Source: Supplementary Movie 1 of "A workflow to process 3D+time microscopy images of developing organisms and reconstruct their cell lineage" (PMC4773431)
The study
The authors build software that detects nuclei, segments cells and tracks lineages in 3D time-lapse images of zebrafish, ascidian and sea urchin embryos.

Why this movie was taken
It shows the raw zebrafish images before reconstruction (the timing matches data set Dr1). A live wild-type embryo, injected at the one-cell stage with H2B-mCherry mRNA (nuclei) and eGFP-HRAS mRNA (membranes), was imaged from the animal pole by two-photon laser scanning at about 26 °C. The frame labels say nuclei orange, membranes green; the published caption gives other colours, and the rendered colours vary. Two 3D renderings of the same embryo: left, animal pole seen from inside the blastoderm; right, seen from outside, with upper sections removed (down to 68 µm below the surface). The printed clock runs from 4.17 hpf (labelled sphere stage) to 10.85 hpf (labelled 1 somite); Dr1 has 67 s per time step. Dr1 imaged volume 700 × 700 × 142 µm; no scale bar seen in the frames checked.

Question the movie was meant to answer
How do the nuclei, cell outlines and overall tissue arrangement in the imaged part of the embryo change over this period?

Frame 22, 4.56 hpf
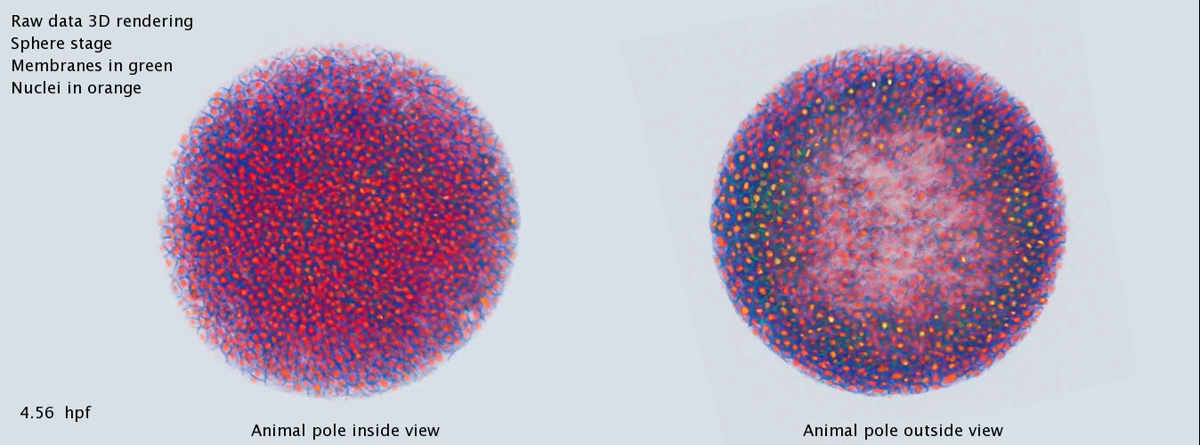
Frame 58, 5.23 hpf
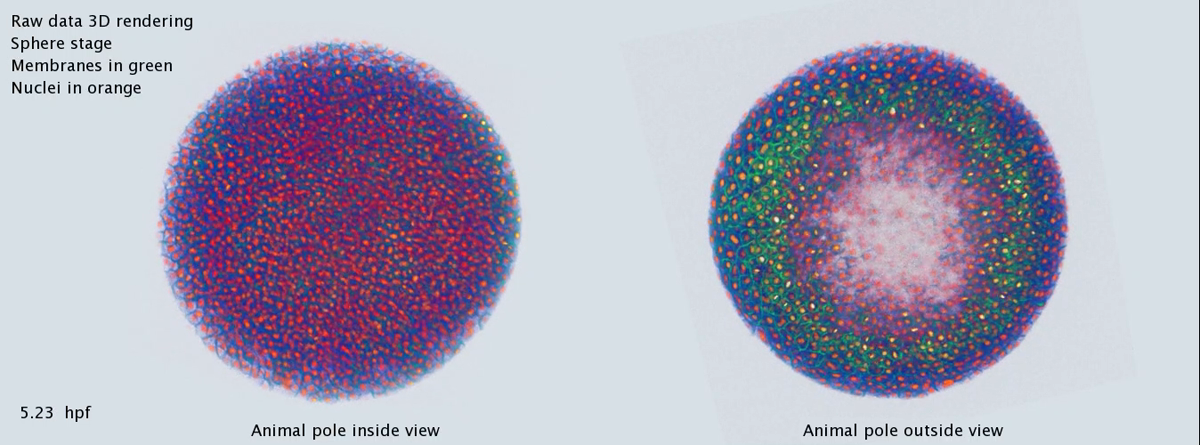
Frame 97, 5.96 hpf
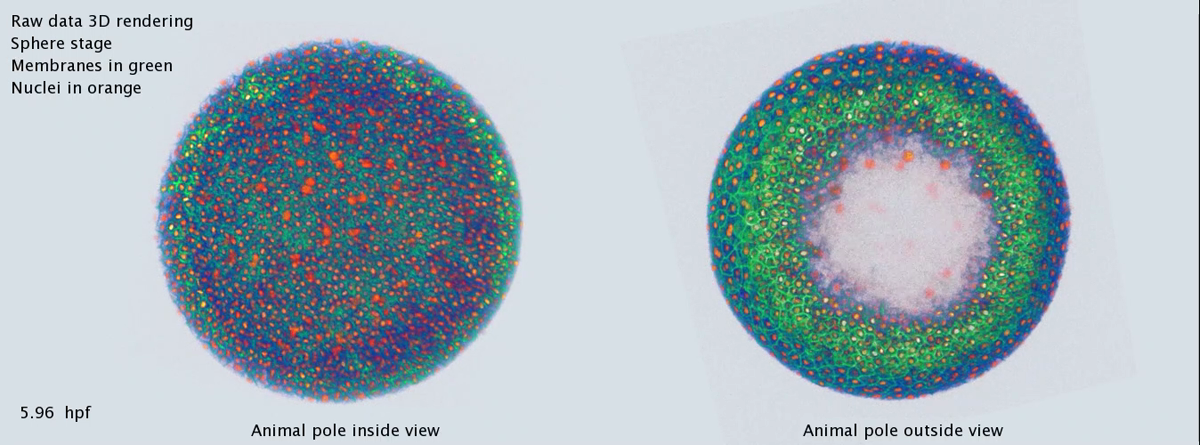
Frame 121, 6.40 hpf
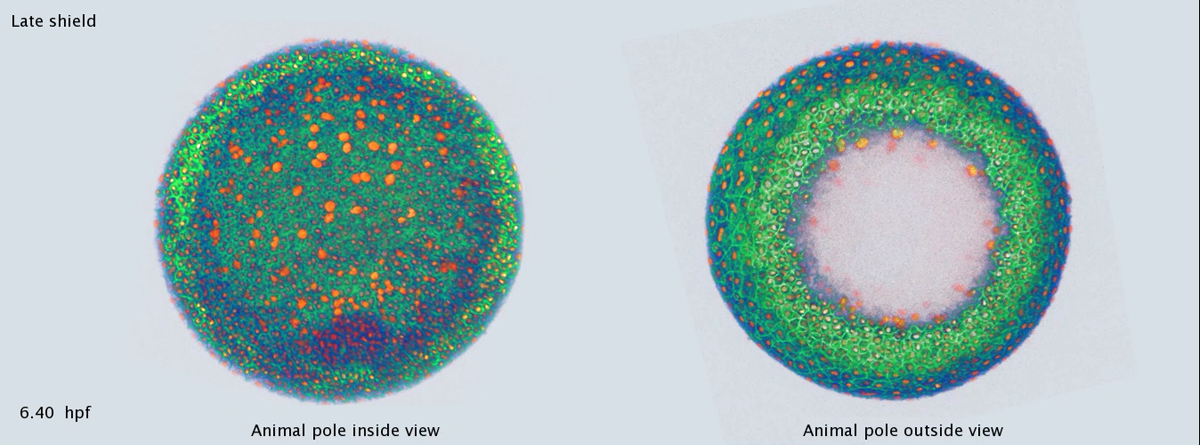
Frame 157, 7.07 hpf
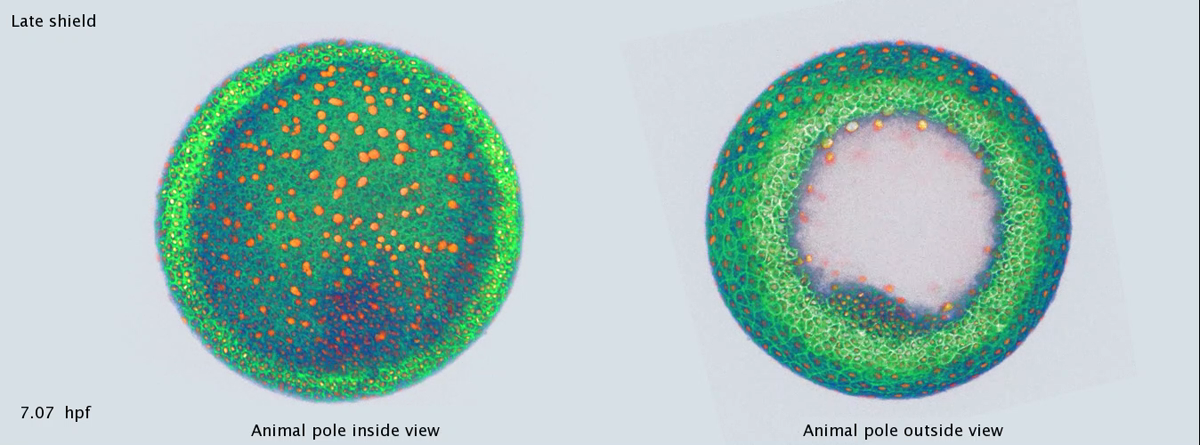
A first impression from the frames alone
Yolk syncytial nuclei drift away from the future dorsal side before internalised mesendoderm is visible. Frames: large soft-edged nuclei share one direction, away from the side where the crowded patch resolves only at about 6.2 hpf, while cells above spread outward in all sectors. Knowledge: syncytial nuclei can follow overlying mesendoderm through adhesion. Inference: that coupling cannot easily explain drift beneath a region with no mesendoderm yet, so a directional yolk cytoplasm flow may anticipate the axis or arise from asymmetric doming. Whole-embryo rolling is the main alternative, although overlying cells do not share the motion.

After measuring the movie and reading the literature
Yolk nuclei slide away from the dorsal side
In one zebrafish embryo, the large nuclei that can be followed on the yolk surface slide together from the future back side towards the belly side from about 5.5-5.65 hours, while the cells above spread outwards; the first few to move do so minutes before internalised cells enter the imaged region and about 200-300 micrometres away from them.

The decisive tests cannot be run here: there is no second zebrafish embryo, no block of internalisation, and the dorsal margin is outside the imaged volume. The cause therefore stays untested.

The yolk of a zebrafish embryo is capped by a syncytial layer, a shared cytoplasm with large nuclei. In this movie they become visible at about 5.4-5.7 hpf as the blastoderm thins. The first reader saw them drift away from the future dorsal side before internalised cells were visible. That is correct.

Of trusted tracks, 5 of 5 move ventrally at frames 73-79, 13 of 13 at 79-85, 14 of 15 at 85-91 and 66 of 68 at 115-121; median speed peaks near 1.2 px/frame, about 1.8 um/min, and fades by frame 170 (scale; orientation). Hundreds of small nuclei meanwhile spread outward in every sector. Deep cells expand while yolk nuclei converge sideways. The other rendering of the same data agrees, 17 of 17 tracks.

Stage drift and whole-embryo rolling fail: deep cells barely rotate and subtracting their rotation leaves the drift. The yolk opening grows without a matching shift. A roll of the yolk surface alone explains 68-82% of the motion but not the convergence.

Timing: of four trusted tracks starting by frame 72, three lie flat and bend at about frames 73-80 (5.5-5.65 hpf); one was already drifting slowly. The authors' labelled hypoblast cells first appear at about 5.69-5.71 hpf (caption), some 185-290 um dorsal of these nuclei. So drift precedes overlying mesendoderm for these few nuclei; an earlier slow drift is not excluded.

The reader's inference goes further than the data. Cells already internalising at the margin would be unseen, and the syncytium is continuous, so a push or drag could be transmitted. From frame 109 the fastest nuclei lie just ahead of the hypoblast, which fits. Against it, central nuclei are fast first, a more dorsal one starts later, and no dorsal-high gradient is detectable before frame 97. I favour transmitted coupling (about 50%) over autonomous yolk flow (about 30%); this is inference.

The source text, supplement text, and Figs 2 and 6 do not report it; Figs 1 and 3-5 were not opened. The nearest paper opened, PMC2873407, describes inward spreading of yolk nuclei; the likelier match it cites, D'Amico & Cooper 2001, was not readable. I treat this as a new case of a known kind, with a possibly new early onset, in one embryo.

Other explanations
1. Autonomous YSL or yolk cytoplasm flow (about 30%). For: early speed maximum at the centre, far from any seen hypoblast; later dorsal maximum. Against: near-coincident with hypoblast entry; margin cells unseen; one embryo, no perturbation.
2. Roll of the yolk surface under a stationary blastoderm (about 13%). For: a pure roll explains 68-82% of squared YSN motion and about 0.8 in the early windows. Against: convergence in x (CI excludes 0 in every window from 73) and in y (only from frame 97), and the later dorsal-high profile. Roll plus convergence is not excluded.
3. Whole-embryo rolling or stage drift (below 2%): deep-cell rotation at most about 0.06 deg/frame per axis in 73-121; disc centre fixed within 0.7 px.
4. Asymmetric doming or tilted view (about 3%): the yolk opening grows with stable offset (dy +9 to +12 px, frames 52-112). It shifts somewhat ventrally only at 118-124 (+8.5, +5.8), after drift began. Dome height itself was not measured.
5. Mistaken tracking of deep nuclei (below 2% for trusted tracks): they run on as unmistakable large nuclei.

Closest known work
Nearest opened: PMC2873407 (passages): at the onset of epiboly some YSL nuclei spread inward to form the I-YSL. Same nuclei; the passages read give no dorsal-to-ventral drift. Left as possibly new: direction, timing against hypoblast entry, and opposite divergence to the deep cells, in one embryo.
Likely closer but not found or read: D'Amico & Cooper 2001, 'Morphogenetic domains in the yolk syncytial layer of axiating zebrafish embryos' (title in the PMC2873407 references). From memory (a lead, not a test) it describes YSN epiboly and convergence-extension like overlying mesendoderm; it may already cover this drift.
PMC7058935 (opened, a check, passages): uneven YSN distribution in fak1a morphants; not direction or timing. Cites review Carvalho & Heisenberg 2010 (not opened).
PMC3744077 (opened, a check, passages): deep-cell tracking, sphere to 50% epiboly; YSN named, not tracked in passages read.
PMC3907431 (opened, a check, passages): BMP inhibition delays YSN epiboly in killifish. Different movement.
PMC2783034 (opened, a check, passages): blastoderm disconnected from YSL nuclei; no drift.
Search lists only: PMC5364273, PMC12912265, PMC7416079.

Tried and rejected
Whole-embryo roll (deep-cell rigid fit); tilt or asymmetric doming (opening offset); tracking error (second rendering, long tracks, kymograph); pure rigid yolk roll (leaves convergence, but explains most of the motion). Large-blob detections before about frame 73 follow the small nuclei and were not used as YSN. Ten literature searches did not return the primary YSN-movement papers.

